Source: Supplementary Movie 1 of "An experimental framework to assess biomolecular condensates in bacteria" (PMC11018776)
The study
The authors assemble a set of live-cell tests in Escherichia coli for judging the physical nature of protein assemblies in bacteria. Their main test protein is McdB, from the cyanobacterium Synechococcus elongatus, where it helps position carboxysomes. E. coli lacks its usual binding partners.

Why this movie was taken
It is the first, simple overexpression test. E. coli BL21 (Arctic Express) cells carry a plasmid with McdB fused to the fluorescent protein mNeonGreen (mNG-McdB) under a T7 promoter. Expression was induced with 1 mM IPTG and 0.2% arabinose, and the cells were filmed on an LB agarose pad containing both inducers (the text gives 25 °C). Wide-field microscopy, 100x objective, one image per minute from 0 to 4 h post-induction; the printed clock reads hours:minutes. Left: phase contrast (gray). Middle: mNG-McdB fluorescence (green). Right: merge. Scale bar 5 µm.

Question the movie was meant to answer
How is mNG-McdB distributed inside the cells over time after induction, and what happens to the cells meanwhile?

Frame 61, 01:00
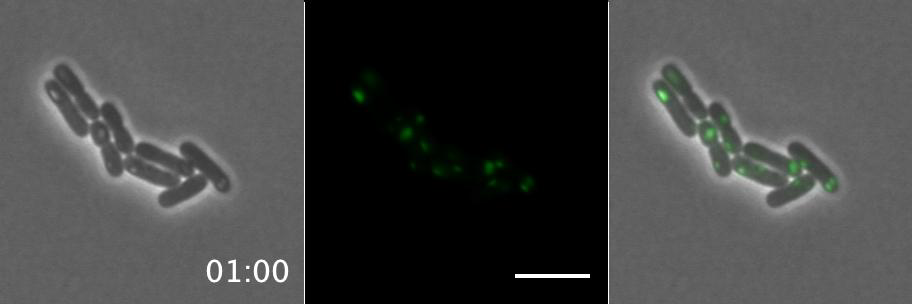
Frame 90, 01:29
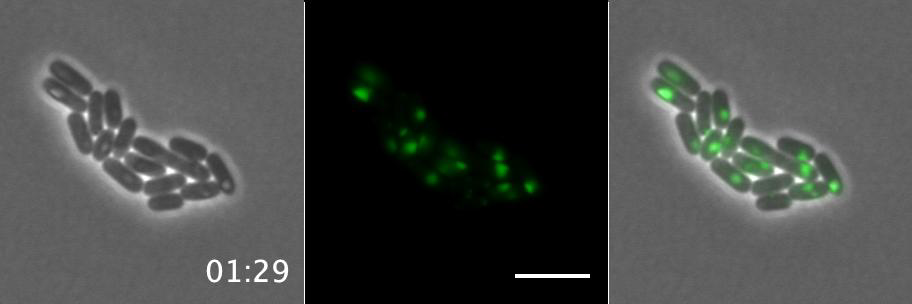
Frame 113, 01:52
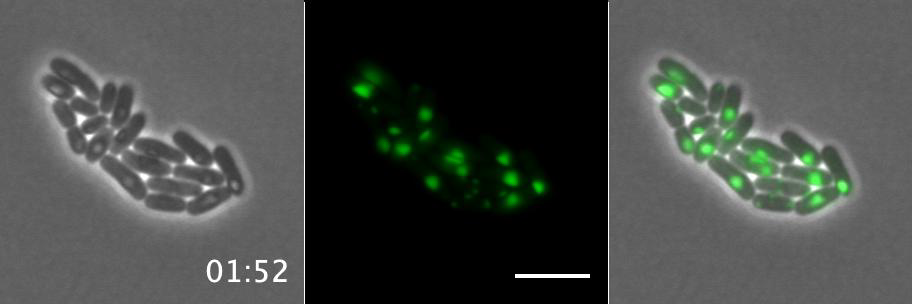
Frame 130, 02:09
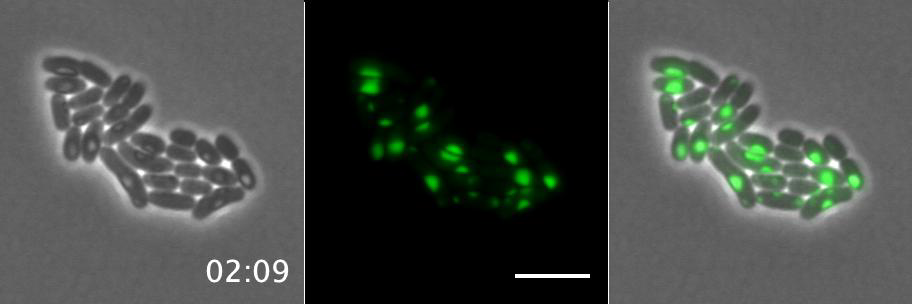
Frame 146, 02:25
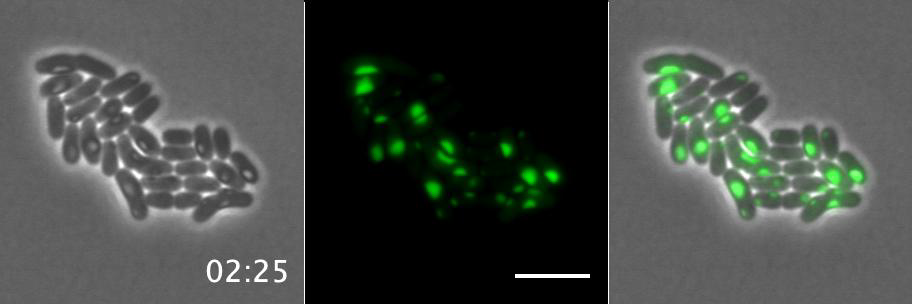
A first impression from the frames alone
A broad, smeared mNG-McdB signal becomes one compact body. From about 00:48 to 01:42 this cell shows a wide, soft signal along much of its length, while its neighbour at the same end already has a sharp polar body. Between about 01:49 and 02:03 the smear brightens and becomes a compact, sharp-edged inclusion. The lobed smears in the central cells sharpen in roughly the same window. The notes say protein is clustered from first detection, so a cell going from dispersed to compact is a possible exception. It could reflect crossing a concentration threshold, or many unresolved clusters coarsening. A cell tilted out of focus and later flattening would look similar. The sharp neighbour argues against a whole-field focus drift but not against a local tilt.

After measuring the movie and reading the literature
A blurred protein clump comes into focus
A soft green glow in one bacterium that seems to condense into a sharp clump is best explained as a clump that was already there and came into focus as the crowded cell moved, although no depth images exist to prove it.

The first reader saw a cell whose green signal was broad and soft beside a neighbour with a sharp polar body, and which later showed a compact inclusion. The visible change is real in that one cell: the short width falls from about 1.1 to 0.6 µm and the peak rises from 78 to 212 between frames 108 and 140, while the neighbour stays sharp. By a fixed rule, 4 of 42 tracked spots in this movie sharpen and 2 of 42 soften.

The deciding test, a z-stack, does not exist, and one test went against a simple focus story: the cell's outer phase edge hardly changes. The whole cell was therefore probably not far out of focus. A body at the floor or roof of the cell could still have been.

What the cell was doing differs from the proposal. McdB crossing a threshold from a dispersed state should first fill the cytoplasm, as the paper's Figure 2 shows for another construct. Here the signal is one rounded blob near one end from the start, and the far end is nearly dark (26 against 1 at frame 62). A blurred compact body fits 8 of 8 sampled frames; a whole-cell signal fits poorly in all eight. The total shows no step, although the measures disagree on how fast it grows. A pale body is visible in phase at the blob long before the fluorescence sharpens.

Motion is a plausible cause. Over the same half hour the cell divides, swings about 40 degrees, and its body ends against the inner long wall. Rolling is my guess and is untested; the body also drifted off the midline earlier without sharpening, which simple rolling does not predict.

Two comparisons show that appearance can change in these movies without condensation. One small focus blurs within about five minutes and later partly recovers at roughly similar total. In the insoluble control, a haze becomes a sharp body within one five-minute frame, with the phase image changing in that same frame and no jump in whole-field light; local light did rise and pixels saturated, so local conservation is not shown. In Movie 2, 0 of 12 tracks sharpened, a weak zero.

The paper does not discuss this cell; Figure S1a shows it at 1 h without comment. Depth blur in bacteria is already well described, as is colony buckling.

I put optical/geometric change at about 85%, and true tightening of a loose patch or cluster cloud at about 10%. The practical lesson is modest: a soft cell in this single-plane movie is not evidence of dispersed protein.

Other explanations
1. Threshold condensation of a soluble pool (about 4%). For: source Fig. 2b-d shows mCherry-McdB going from no focus to focus with rising concentration, and McdB foci coexist with a dilute phase. Against, in this cell: far end nearly dark beforehand, no step in total, whole-cell model fails in 8 of 8 frames, and the neighbour had a sharp focus at integral 5.6k (frame 48) while this cell was still soft at 30k (frame 110).
2. Coarsening of many unresolved clusters in one region (about 6%). For: one plane cannot exclude it, and total would be conserved. Against: a single blurred body fits, a phase body appears early, no sub-spots resolved.
3. A loose membrane patch that contracts or wets the wall (about 5%, may coexist with motion). For: the final body hugs the inner long wall; short axis shrinks more than long axis (15.9 to 8.8 versus 21.3 to 18.1 px, frames 108-148); outer phase edge is steady. Against: in squared widths the two reductions are comparable (about 175 and 126), as changing blur would give.
4. Whole-field focus drift: excluded, neighbour stays sharp.
5. Saturation or display scaling: unlikely here, peak is 80-90 of 255 when sharpening starts.
6. Central lobed smears: at least one central spot is among the 4 sharpeners (155,155; frames 114-142, integral 16.4k to 13.2k), and these cells also reorient. Cause not tested.

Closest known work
Nearest: PMC11368818 (passages read), npj Imaging 2024, widefield artefacts in bacteria. Same: cell thickness is near the depth of field, spots at other depths blur and dim, colony neighbours bleed light. Differs: simulations and size/counting errors, not a large inclusion sharpening over time. Left as new: only an example, nothing in principle.
PMC4208374 (passages read): E. coli microcolonies buckle out of plane under agarose; a source of vertical motion, no inclusions.
PMC2957392 (passages read): PdhS-mCherry in E. coli goes from diffuse to polar foci to refractile bodies; the biological change the reader proposed, but with cytoplasm-wide signal and over hours.
PMC10554743 (passages read): McdB forms polar foci with a dilute phase as concentration rises; different tag, strain and expression.
PMC11018776: source paper.

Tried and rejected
Joint-Gaussian integral as proof of constant total: it nearly plateaus while an outer-half aperture and a single-spot fit grow; only absence of a step is claimed. Body offset as a direct roll gauge: it does not track width before frame 110, and the inner-edge detection jumps at 111-121 and 137-140. Light beyond the outer phase edge as a defocus test: 2-10%, uninformative. First scale-bar reading picked up a panel border, redone in a check. First cIagg track list: most 'SOFTEN' entries are aggregate growth or saturation, not used. Movie 2 zero: no positive case there, weak.

